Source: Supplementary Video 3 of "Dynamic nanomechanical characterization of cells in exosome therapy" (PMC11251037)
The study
The authors use three-dimensional traction force microscopy to follow how human endometrial stromal cells, injured in culture with mifepristone for 48 h, respond to exosomes from human umbilical cord mesenchymal stem cells.

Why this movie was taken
It follows one injured cell on a collagen-coated polyacrylamide gel (about 5.8 kPa) carrying a single layer of fluorescent beads, whose displacement gives the stress. Exosomes were added at t = 0 (1 µg/µL in the study's standard treatment). Left: computed stress map; arrows are in-plane stress (reference arrow 1200 Pa), and the colour scale, -120 to 120, is probably out-of-plane stress in Pa (not labelled in the frames). Right: transmitted-light (bright-field/DIC) view of the same field, showing the cell's position and shape. The printed clock runs from 5 to 600 min; images were taken every 5 min, but the file has 113 frames, so some time points may be missing. Scale bar 20 µm.

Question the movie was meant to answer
Do the cell's shape and the in-plane and out-of-plane stresses it exerts change during the 10 h after exosome addition, and if so when and how?

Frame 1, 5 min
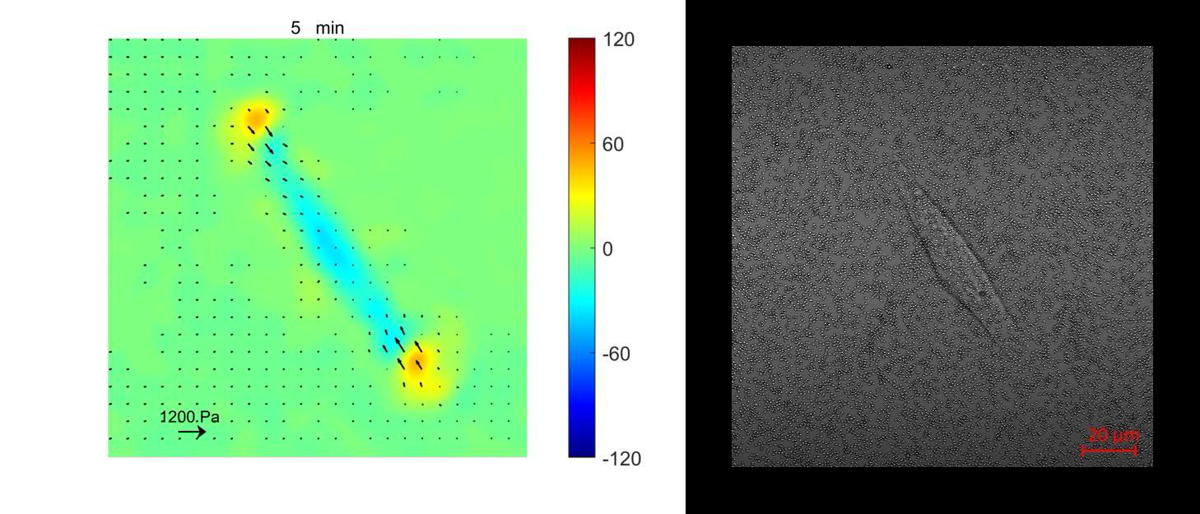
A human endometrial stromal cell, a fibroblast-like cell of the uterine lining, is gripping a soft collagen-coated gel. In such cells, myosin II pulls on actin bundles anchored through integrin adhesions, and this tension deforms the gel. Mifepristone, a progesterone and glucocorticoid receptor antagonist, has injured the cell for 48 h. The experiment asks whether stem-cell exosomes, whose protein and RNA cargo may alter adhesion and contractility, change its shape and pull.

Five minutes after addition, the cell is a narrow bipolar spindle that is still attached and contractile. In-plane stresses concentrate at its two ends, at roughly half the reference arrow or slightly more, and point toward each other along the long axis, as expected of a balanced contractile dipole. These stress poles lie beyond the clearly visible body, so the cell probably anchors through thin processes that transmitted light barely resolves. The putative out-of-plane stress is about +40 to +50 at the poles and about −40 beneath the body. If positive means upward, the slanting tips lift the gel while the tensed body and nucleus press it down. Exosome uptake usually takes longer than this, so I treat the frame as near-baseline, although no pre-treatment frame is shown.

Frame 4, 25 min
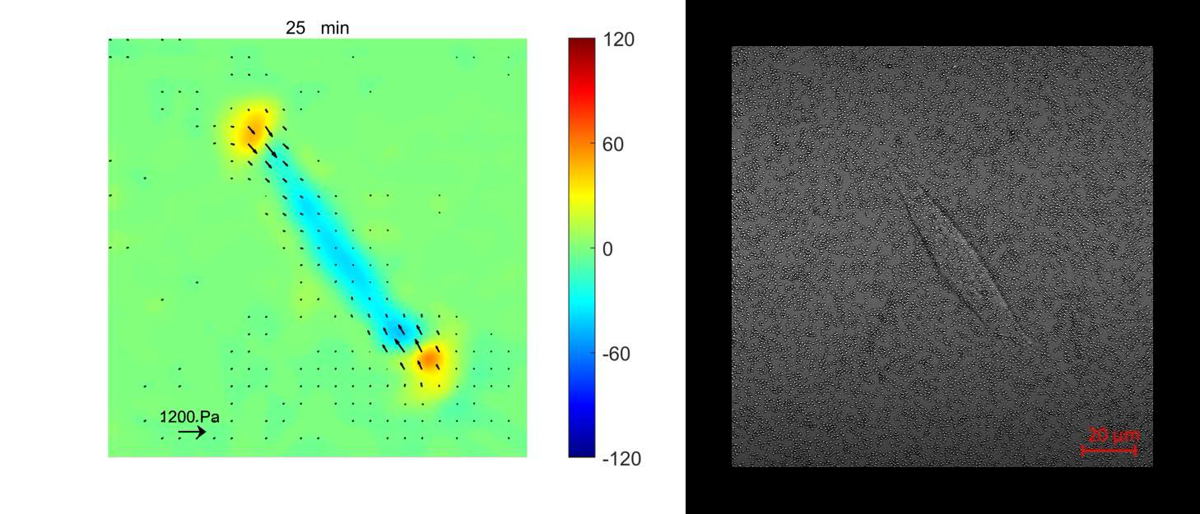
The cell keeps its established contractile dipole through 25 min, with no clear early response to the exosomes. Its body remains a narrow spindle, and its two ends still pull inward at broadly similar strength. The slightly longer arrows at the upper end and the rise and fall of peak out-of-plane stress to about +50 to +60 are within the variation between neighbouring time points.

The lower end does change a little. Its traction pole shifts by about 4 µm, mostly sideways, after 10 min, and the visible body tapers further toward it. A downward-pressing patch, about −45, now sits just behind the lifting tip. The bead layer outside the cell moves by less than 0.5 µm, so the shift belongs to the cell, not to field drift. The cell is probably remodelling adhesions there, with actomyosin reloading newer anchorage sites. Such turnover takes minutes in fibroblasts and needs no new gene expression. Without an untreated cell for comparison, I cannot attribute it to exosomes.

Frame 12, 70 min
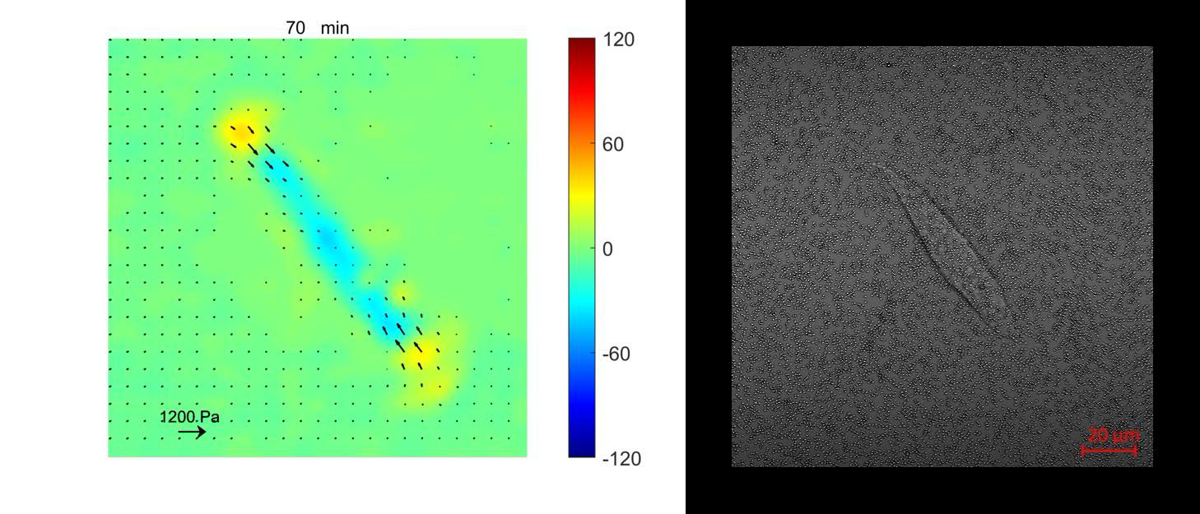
The cell keeps its contractile dipole through 70 min, but it is redistributing its grip near the lower end. By 35 min the strong lift at that tip has fallen from about +55 to about +25 and spread outward. It partly recovers by 65 min, then eases again, while the inward in-plane pull persists at broadly similar strength. This suggests that the cell is shifting load among several adhesions rather than letting go.

A small lifting spot, roughly +10 to +15, also emerges beside the body just behind this tip. It is clear by 45 min and still there at 70 min, and the downward-pressing band narrows next to it. It stays in one place and carries little inward pull, so it could be a minor side adhesion, perhaps under a small protrusion that transmitted light does not resolve, or a local bead-tracking error.

At 70 min the upper pole weakens to about +37 and moves roughly 3 µm away from its earlier position, while the lower pole barely shifts. The bead layer is steady to within 0.1 µm between these frames, so the upper end has changed locally, although this is still a single time point. The body remains a spindle, and no exosome-specific response is evident.

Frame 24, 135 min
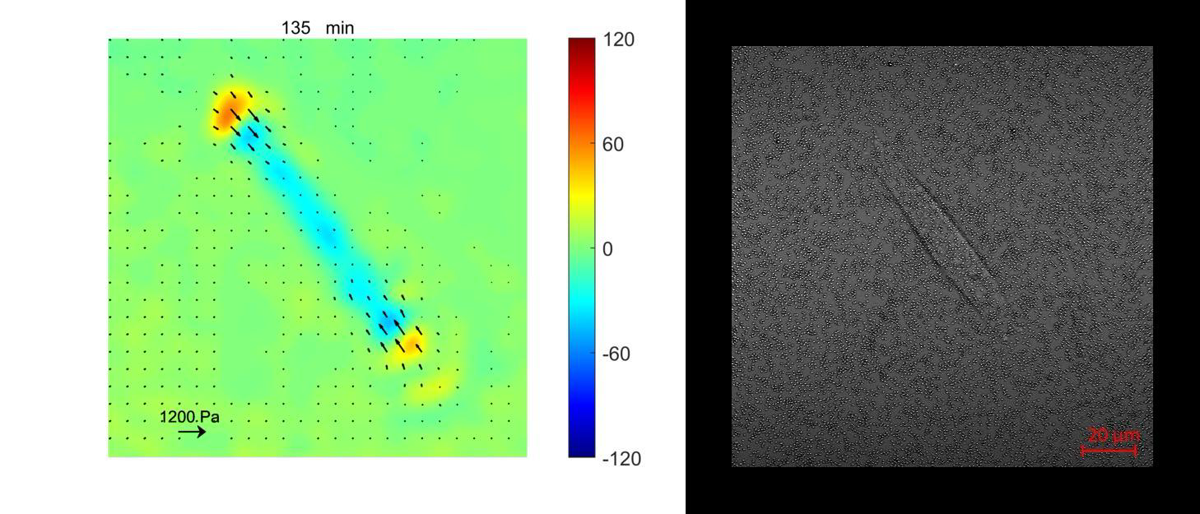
The cell is rebuilding its upper anchorage farther out and then loading it. By 80 min the compact lift there has loosened into a weak arc of about +25, and inward arrows have shortened to about a third of the reference. From 90 to 135 min the arc condenses into a focus of about +60, in-plane pull recovers to about 0.6 of the reference, and a downward-pressing patch forms just behind it. The upper tip has probably protruded in a small fan whose new integrin adhesions matured as actomyosin tension returned. Its stress pole ends about 8 µm farther out than at 70 min, far more than the submicrometre movement of the bead layer.

At the lower end, lift retracts about 5 µm into a compact focus near the body by 135 min, leaving a weak outer remnant, while the side spot weakens. The cell is probably shedding peripheral grips there. One end has therefore advanced while the other withdrew, and the poles are only about 3 µm farther apart.

The body remains a spindle. The timing would allow exosome uptake, but ordinary adhesion turnover could do the same.

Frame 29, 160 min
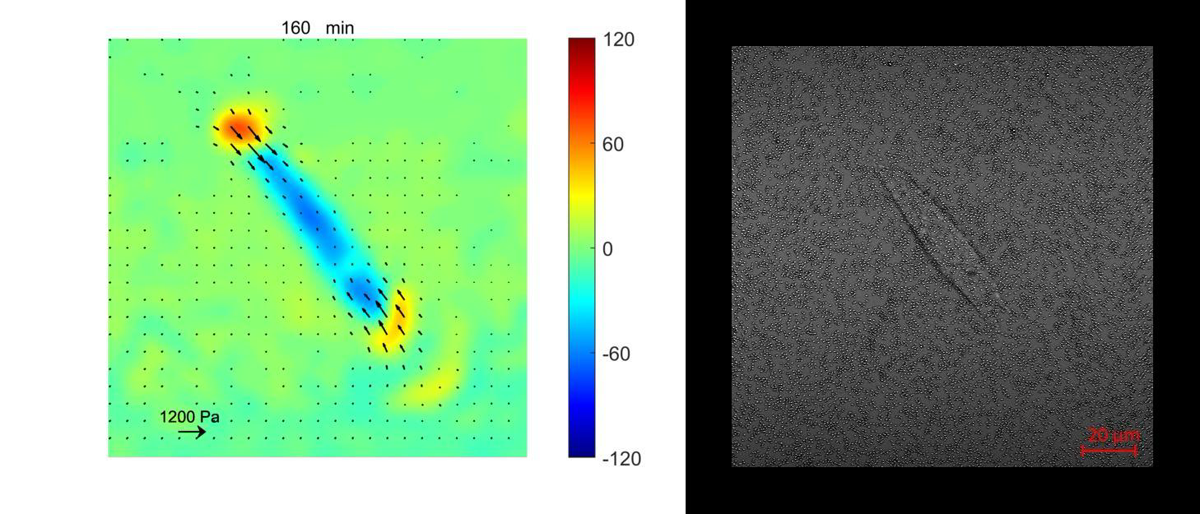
The cell first pulls harder, then shortens its grip from both ends while staying under tension. By 145 min in-plane arrows at both ends have lengthened from about 0.6 to about 0.8 of the reference, and the upper anchorage loads to about +75. At 150 min the upper end loses strength abruptly as the patch behind it disappears, then reloads to about +70 some 6 µm closer to the body. The lower pole holds until 155 min and then pulls back by about 6 µm into a crescent around the tip. The poles end roughly 15 µm closer together, and because both move inward, drift cannot explain it.

In-plane pull stays at about 0.7 of the reference, and downward stress under the body deepens from about −40 to −60. Outer adhesions have probably slipped or detached under the higher tension, letting actomyosin reel in the thin processes and load inner adhesions. The visible body looks slightly shorter and fuller, which could concentrate the downward load.

The upper tip's outward advance was therefore temporary. The outer lower remnant stays put with almost no in-plane pull, so it may be a retraction fibre or residual gel deformation. This may precede a broader shape change, but exosome causation remains unproven.

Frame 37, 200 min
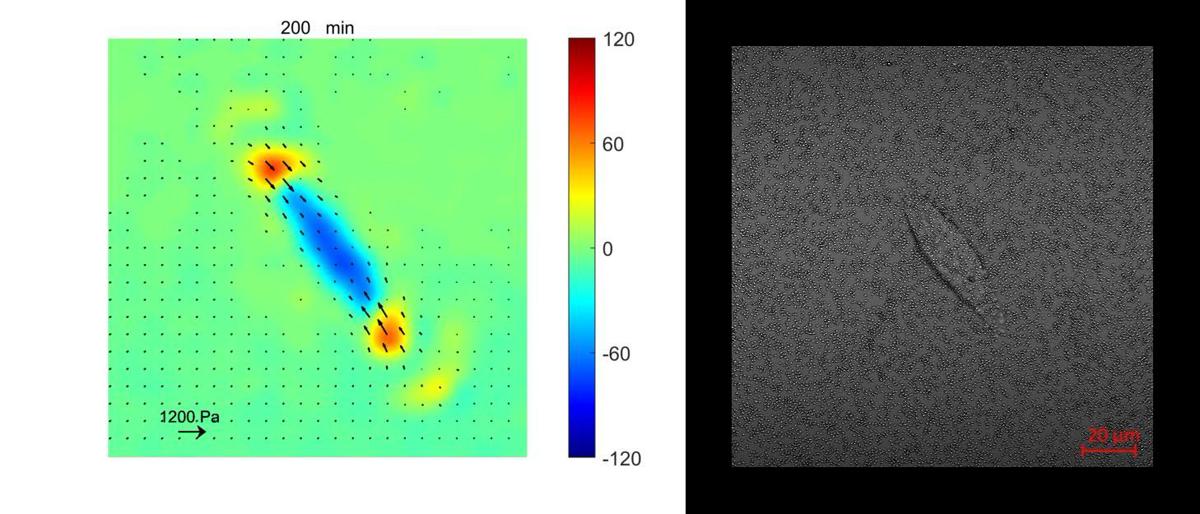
The cell is tightening its two anchorages and then losing the upper one, in a second, larger load-and-slip cycle. At the lower end, the crescent condenses into a focus whose lift climbs from about +45 at 175 min to near +90 by 185 min, with strong inward pull. The upper anchorage loads to about +100 and creeps inward until 195 min, when in-plane arrows reach about 0.8 of the reference at both ends. Within the next 5 min its pole jumps roughly 10 µm toward the body, lift falls to about +70 at both ends and in-plane arrows shorten to about 0.6. Tension probably exceeded what the outer integrin adhesions could hold. The weak arc left beyond the upper tip, like the persistent lower remnant, fits retraction fibres or residual gel deformation.

The poles are now about 16 µm closer, mostly through upper-end retraction, and the visible body is clearly shorter and broader. Downward stress eases to about −50, then deepens to nearly −80 by 195 min as the body shortens, consistent with a thicker, tensed body. An exosome effect is possible but untested here.

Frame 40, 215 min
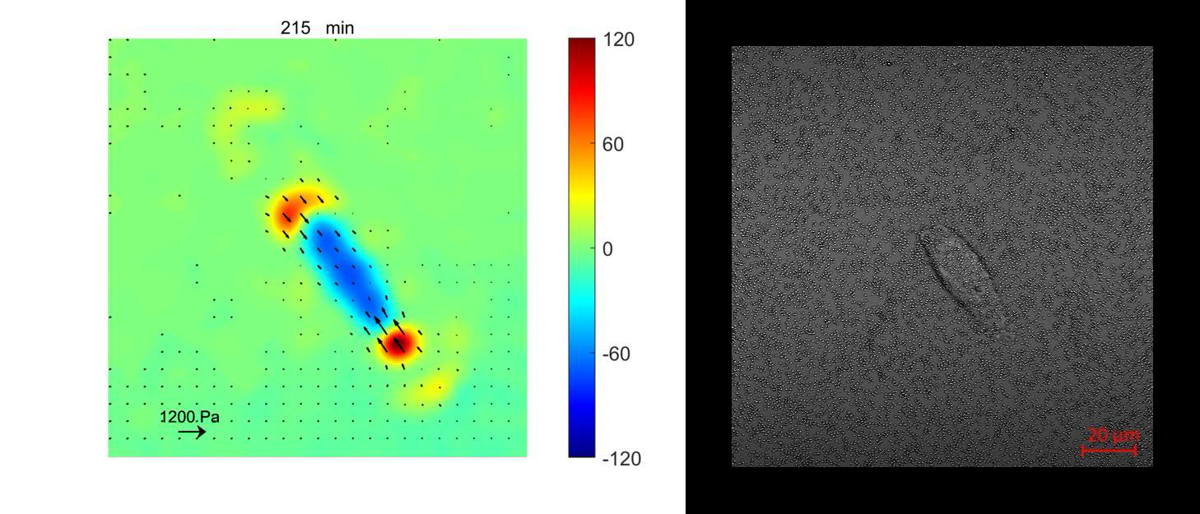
The cell runs a third load-and-slip cycle, faster than the last, and again the upper anchorage yields. From 200 to 210 min it tightens as a whole: lift rises from about +70 to +105 at the upper pole and from about +65 to near +120 at the lower, while downward stress beneath the body deepens to about −95. The rise at both ends fits a cell-wide increase in actomyosin tension. By 215 min the upper pole has jumped roughly 12 µm inward and spread into a crescent of about +75 with shorter arrows, and downward stress has eased to about −75.

The lower anchorage holds at above +100 and even shifts slightly outward, so the shortening is one-sided. It has probably reinforced its integrin adhesions, making it the firmer grip. The visible body is shorter and fuller, its upper end drawn toward the lower. A weak trail extends from the outer upper remnant toward the cell, fitting retraction fibres or residual gel deformation.

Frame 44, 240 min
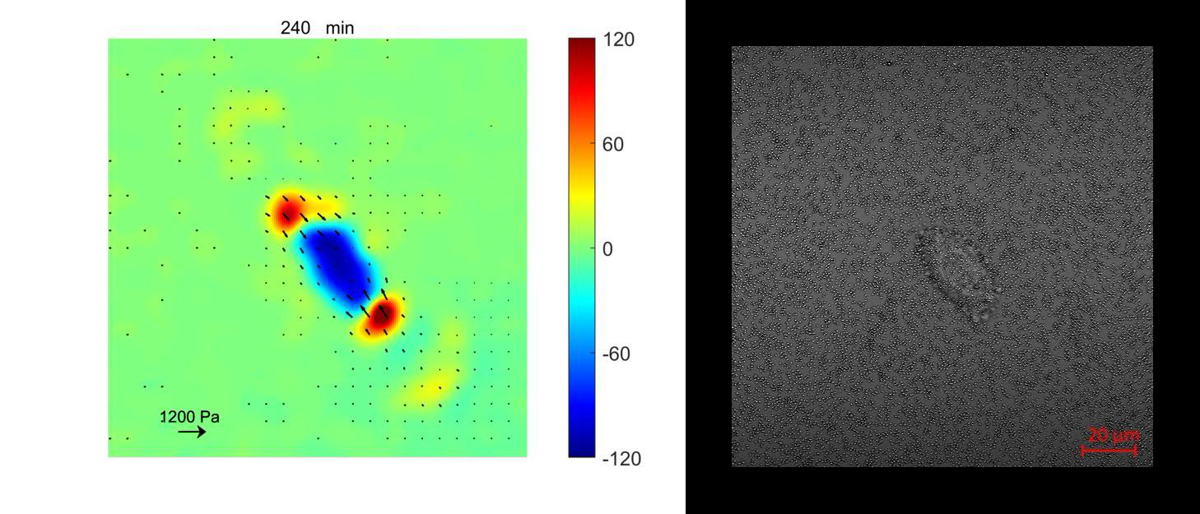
The lower anchorage, which I called the firmer grip, now yields, and the cell rounds up while regaining vertical stress but not sideways pull. By 220 min its lift has collapsed from near +120 to about +50 and its inward arrows have halved to about 0.4 of the reference. Downward stress beneath the body eases to about −55, so losing one anchor unloads the whole cell. The lower pole pulls in about 12 µm by 230 min, while the upper stays roughly in place. By 240 min lift returns to above +100 at both ends and downward stress deepens to about −110, yet in-plane arrows reach only about 0.4 to 0.6 of the reference, well below their peak before the slips. The cell therefore presses and lifts more as it thickens, while pulling sideways less. In detaching HeLa cells, partial loss of adhesion activates cortical actomyosin, which promotes further adhesion loss and rounding (PMC10165398); that could be happening here.

The body turns from a smooth spindle at 220 min into a shorter oval with a knobbly margin from 230 min. The knobs are probably blebs, where cortical actomyosin pressure pushes out membrane, or remnants of retraction. Rounding could also reflect early death or preparation for division; these frames cannot separate them, or implicate exosomes. A side grip of about +30 also appears beside the upper pole.

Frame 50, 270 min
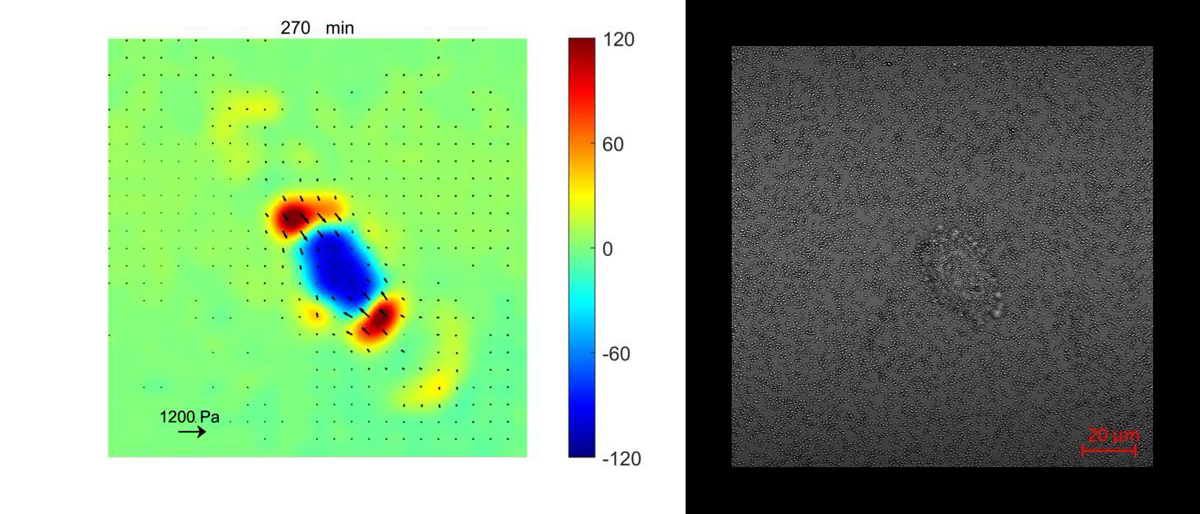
The rounded cell now stops slipping and spreads its grip sideways. Its two main poles stay nearly fixed, about 2-3 µm closer by 270 min, so the load-and-slip cycle pauses. Downward stress beneath the body eases from about −110 to −80 by 260 min, then recovers to about −105 within 5 min as lift also rises at the upper pole. Both anchors hold through this, so the dip probably reflects a brief fall in actomyosin tension rather than a lost adhesion.

The side grip beside the upper pole strengthens to about +50, a new one of roughly +40 emerges near the lower end from 260 min, and the pressed zone becomes shorter and wider. Load is probably being shared among adhesions around a rounder base.

The marginal knobs persist all around the body but change arrangement between frames, favouring active blebs over fixed retraction remnants. Sustained pull argues against complete detachment, but injury-related blebbing, early death and pre-division rounding remain possible, as does an exosome effect.

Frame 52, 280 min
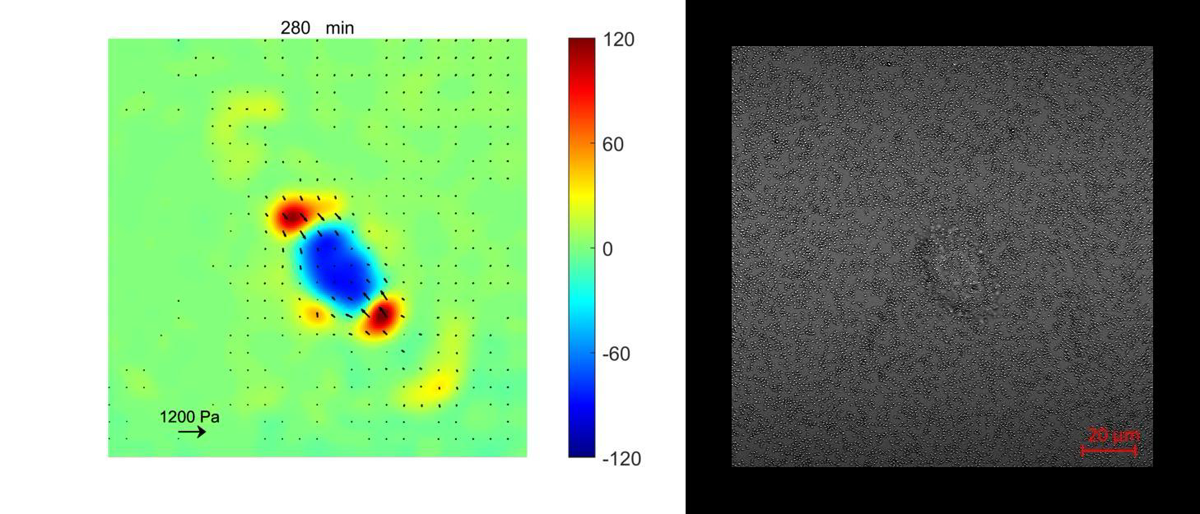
The rounded cell keeps both main anchorages but slightly relaxes its load, without another slip. Lift and inward pull hold through 275 min. By 280 min downward stress beneath the body has eased from about −105 to −90, and the upper pole's lift and in-plane arrows weaken slightly. This resembles the dip around 260 min, so the cell's actomyosin tension is probably fluctuating on fixed anchors; one time point cannot establish a lasting decline.

The cell also shifts load among its minor grips. The upper side grip fades from about +50 to +30, and the lower anchorage tightens into a more compact focus by 275 min, losing its flank toward the lower side spot. That spot strengthens meanwhile, from about +40 to +50 at 275 min, and is still near +45 at 280 min. It also carries a small arrow pointing toward the body, as a real side adhesion should. Sideways load sharing is therefore selective: some side adhesions are unloaded while another takes more.

The body stays oval, with marginal knobs that still rearrange, consistent with continued blebbing. The cell shows no respreading that would suggest recovery, and no exosome effect can be isolated.

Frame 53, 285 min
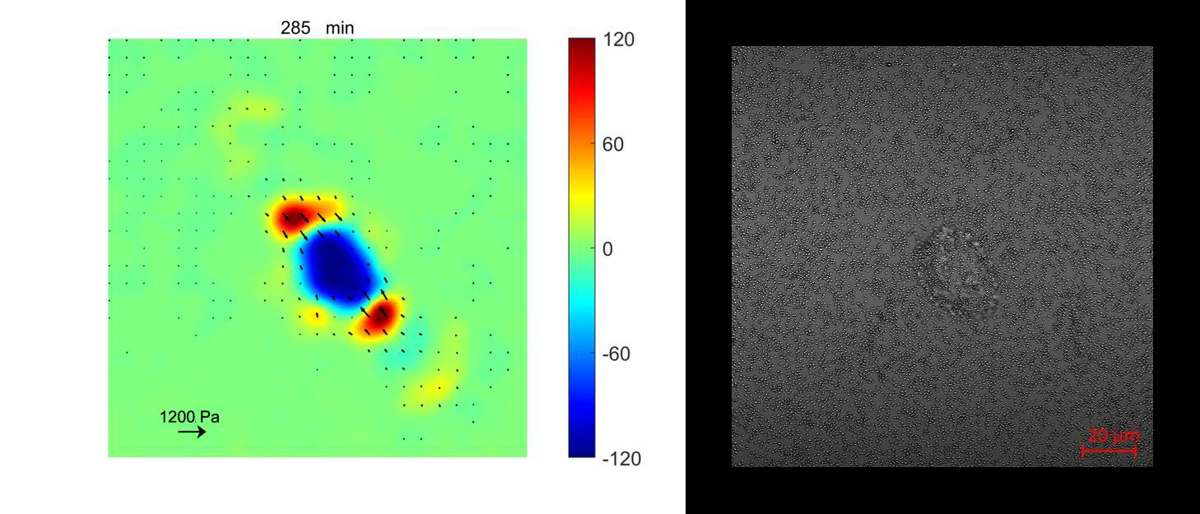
The rounded cell retensions on the same two anchorages, so the easing at 280 min was a fluctuation rather than a lasting decline. Within 5 min downward stress beneath the body deepens from about −90 to about −115, near the end of the scale and among the strongest so far. The deep patch also merges into one broad oval. Both poles stay in place, with lift above +100 and slightly stronger at the upper one, while in-plane arrows barely change.

The cell is therefore pressing down much more without pulling sideways much harder. Cortical actomyosin tension in a taller, rounder body, held down by its edge adhesions, would probably do this. A slight lowering of the cell-free background is too small to explain it.

The upper side grip partly reloads, to about +40, while the lower side spot weakens to about +35, so minor grips still trade load. The marginal knobs rearrange again, without respreading or an identifiable exosome effect.

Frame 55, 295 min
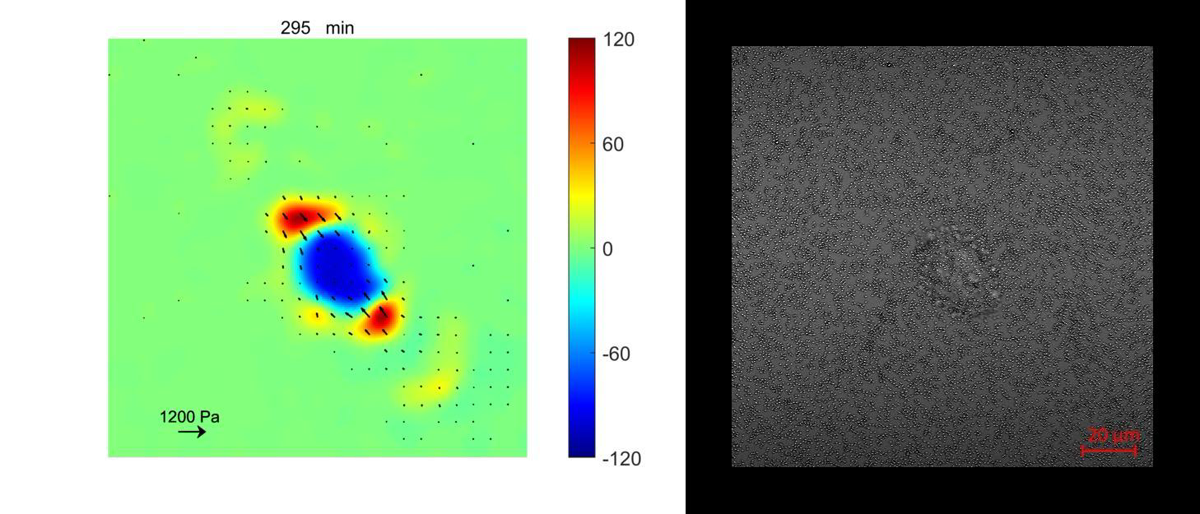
The rounded cell eases its load again on unchanged anchorages, the third such dip since rounding. Downward stress beneath the body holds near −115 until 290 min and then falls to about −103 by 295 min, and peak lift at both main poles drops slightly, to about +110. The cell-free background rises a little by 295 min, which could account for part of the weaker downward stress but not for the weaker lift. Because neither pole slips and the inward arrows stay about as long, the cell has probably lowered its cortical actomyosin tension modestly while its integrin adhesions hold.

At the upper end, the lifting focus broadens along the cell edge and joins the side grip, so load there is probably being spread over neighbouring adhesions. The lower side spot persists.

The marginal knobs change arrangement again while the body stays oval, consistent with continued blebbing. The cell shows neither respreading nor division, and these small fluctuations cannot be tied to exosomes.

